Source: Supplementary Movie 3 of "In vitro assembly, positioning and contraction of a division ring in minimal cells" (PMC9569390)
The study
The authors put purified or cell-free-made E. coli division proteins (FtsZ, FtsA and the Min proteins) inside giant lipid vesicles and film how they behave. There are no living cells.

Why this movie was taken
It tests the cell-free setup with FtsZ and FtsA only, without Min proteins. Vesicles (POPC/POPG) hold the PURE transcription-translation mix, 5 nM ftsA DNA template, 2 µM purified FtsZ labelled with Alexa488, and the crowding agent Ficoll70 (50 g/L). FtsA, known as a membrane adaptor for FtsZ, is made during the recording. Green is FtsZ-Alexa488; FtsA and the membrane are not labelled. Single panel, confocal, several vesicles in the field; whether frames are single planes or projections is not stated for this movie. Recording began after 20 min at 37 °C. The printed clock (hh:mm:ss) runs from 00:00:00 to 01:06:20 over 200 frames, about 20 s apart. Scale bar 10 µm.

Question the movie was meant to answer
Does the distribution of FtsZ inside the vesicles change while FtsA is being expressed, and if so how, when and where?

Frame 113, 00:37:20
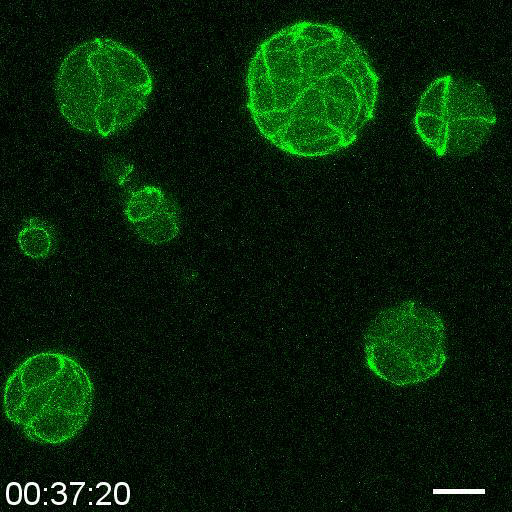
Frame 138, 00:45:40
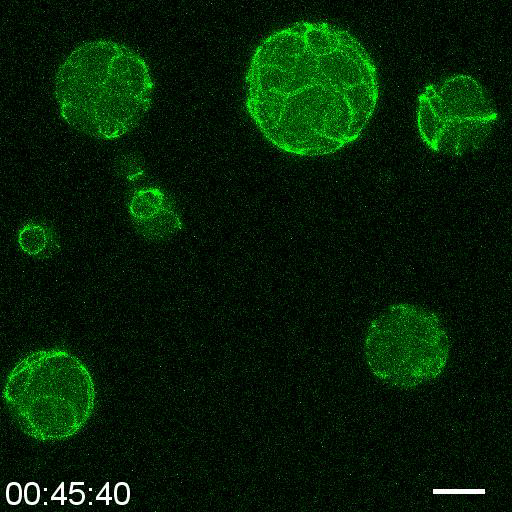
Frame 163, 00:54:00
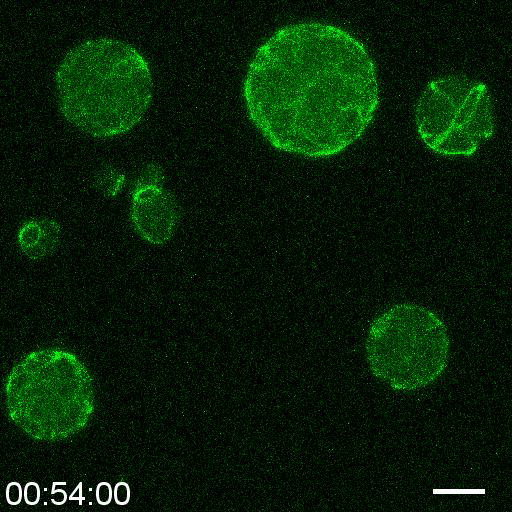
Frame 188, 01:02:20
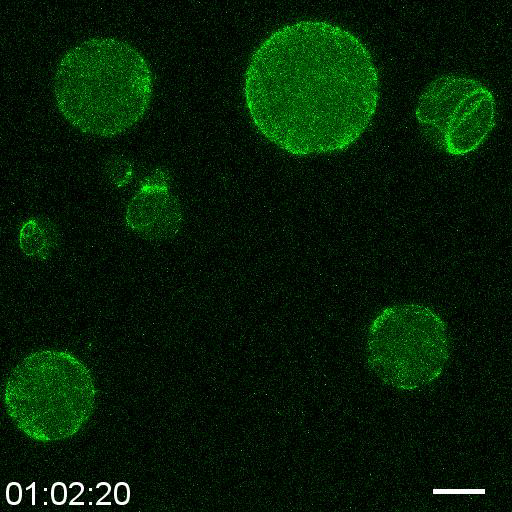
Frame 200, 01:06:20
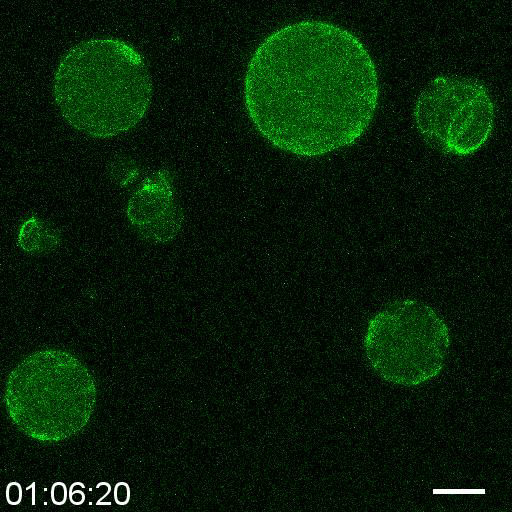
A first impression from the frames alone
FtsZ cables disperse late although the rim signal persists. Seen: meshes that built up over the first 20-30 min break into short pieces and fade, leaving an even lumen and a patchy rim. The lower-right goes first (about 36-41 min), then the upper-left, then the lower-left and the largest (about 50-58 min). The upper-right keeps bright bundles to the end despite similar dimming, so bleaching alone does not explain the loss. The background predicts that accumulating FtsA recruits FtsZ, not that the cables later dissolve. Inference: an excess of FtsA over FtsZ may cap or unbundle filaments, or GTP/energy may fall; FtsA opposing FtsZ bundling is known from lipid monolayers (PMC5508204, cited in the notes). Rim persistence suggests tethering survives while bundling fails, so the two may be separable.

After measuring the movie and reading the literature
FtsZ cables fade late, membrane signal stays
In artificial cells that keep making the anchor protein FtsA, cables of the division protein FtsZ build up and then fade in four of five large vesicles of one recording, while much of the FtsZ still lines the membrane; why they fade was not tested.

What could not be tested comes first: FtsA is not labelled and its amount never varied, so the cause of what follows is open. All of it comes from one field with five large vesicles.

FtsZ is the filament protein of the bacterial division ring; FtsA ties it to the membrane. Here FtsZ is fixed at 2 uM while FtsA is being made, and FtsZ cables spread over the membrane. The first reader saw them vanish later. They do, in 4 of 5 large vesicles. A noise-free, bleach-corrected measure of cable contrast falls to 0.26-0.35 of its peak, back to the level before any mesh, with half-loss at 35-38 min in the lower-right vesicle and 47-55 min in three others. The fifth keeps 0.79 of its peak while dimming alike, so bleaching of the label does not explain the loss. Two smaller objects keep rings by eye, although the one measured ends at 0.49 of its peak.

The disc centre is not lumen, since the field is a 3D maximum projection. In 4 of 4 fading vesicles the profile is that of a filled ball at the start and a shell at the end, so much FtsZ still lines the membrane. Partial release is not excluded: the interior share rises slightly in one vesicle and briefly in another, and the corrected rim slips slightly in one. That anchoring outlasts bundling is therefore supported, for these four.

Excess FtsA fits best (about 50%). FtsA opposes FtsZ bundling on lipid, and cables do not collapse in 8 of 8 vesicles where FtsZ is made together with FtsA (Movie 6), nor, by eye, in Movie 7. Those movies differ in FtsZ variant, label and template, and relative contrast in Movie 6 does fall as pixels saturate. Against it, bundles survived raised FtsA on flat bilayers, and mesh onset does not predict loss. Partial loss of GTP and photodamage remain open; the evidence against photodamage is one vesicle.

The paper shows mesh growth; its images stop at clock 40 min and its plots at 50 min. Its 60-min panel shows the lower-right vesicle nearly bare, without comment. In the peer-review file the authors already suggest instability at high FtsA:FtsZ. The nearest paper opened, PMC7527988, reports homogeneous coats and patches in liposomes. What is left as new is the passage from mesh to coat within one vesicle: a new case of a known kind. Deciding tests: stop FtsA synthesis once cables exist, label FtsA, regenerate GTP, image sparsely.

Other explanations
1. Falling GTP/energy or ageing of the mix (about 20%). For: late, progressive. Against: full depolymerisation should refill the lumen, and 4 of 4 end shell-like; bundles outlast this time in Movies 6 and 7. Not excluded: partial release (interior/total rises slightly in LL and briefly in UL) or monomers held by dense FtsA.
2. Photodamage from repeated z-stacks (about 20%). For: total signal falls about 40%; dose was never varied. Against: UR gets the same scan, dims alike and keeps 0.79 of peak, but that is 1 vesicle.
3. Bleaching only lowers contrast (<5%). Against: loss remains after correction.
4. Cables left the imaged depth (about 5%). Against: 10-15 slices at 1-2 um in Methods, constant radii, UR spared. The stack of this movie is not stated.

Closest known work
Nearest opened: PMC7527988: PURE-made FtsA with purified FtsZ in liposomes; homogeneous FtsZ coats are common and patches are in most. It also cites Furusato 2018 for homogeneous recruitment with FtsA and Ficoll70 (secondhand). The end state is thus known; left as new is only the passage from a formed mesh to a coat in the same vesicle, seen in 4 of 5.
PMC5508204 (passages): FtsA minirings keep FtsZ unbundled on lipid monolayers; same direction, but EM end-points, no dissolving cables.
PMC9098913 (opened): more FtsA makes FtsA homogeneous and FtsZ reorganisation slightly faster, but FtsZ bundles remain; different outcome.
PMC6823393 (passages): stable FtsA-FtsZ rings on bilayers. PMC9262947 (passages): nothing relevant returned. PMC5832921 review (passages): FtsA opposes bundling.
PMC4019675 (Loose and Mitchison 2014): not in the collection, not read; it may narrow what is new.

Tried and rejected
A plain interior sd/median index was replaced by frame-to-frame covariance because shot noise inflates it late. Onset versus loss time: no relation (Spearman 0.41, n=5, p=0.49). Size: UR is the smallest of the five (16.7 um) and stays, but LR is almost as small (17.3 um) and goes first, so size alone fails. Interior/total was first read as proof of no release; in a max projection it does not separate lumen from coat, so only the radial profile is used. The rim measure includes cables crossing the rim, so small rises are not read as recruitment. Movie 6 amplitude/mean falls late in 8 of 8, which goes against stability there; saturation (2-10% pixels) also lowers it, so the comparison rests on raw amplitude.

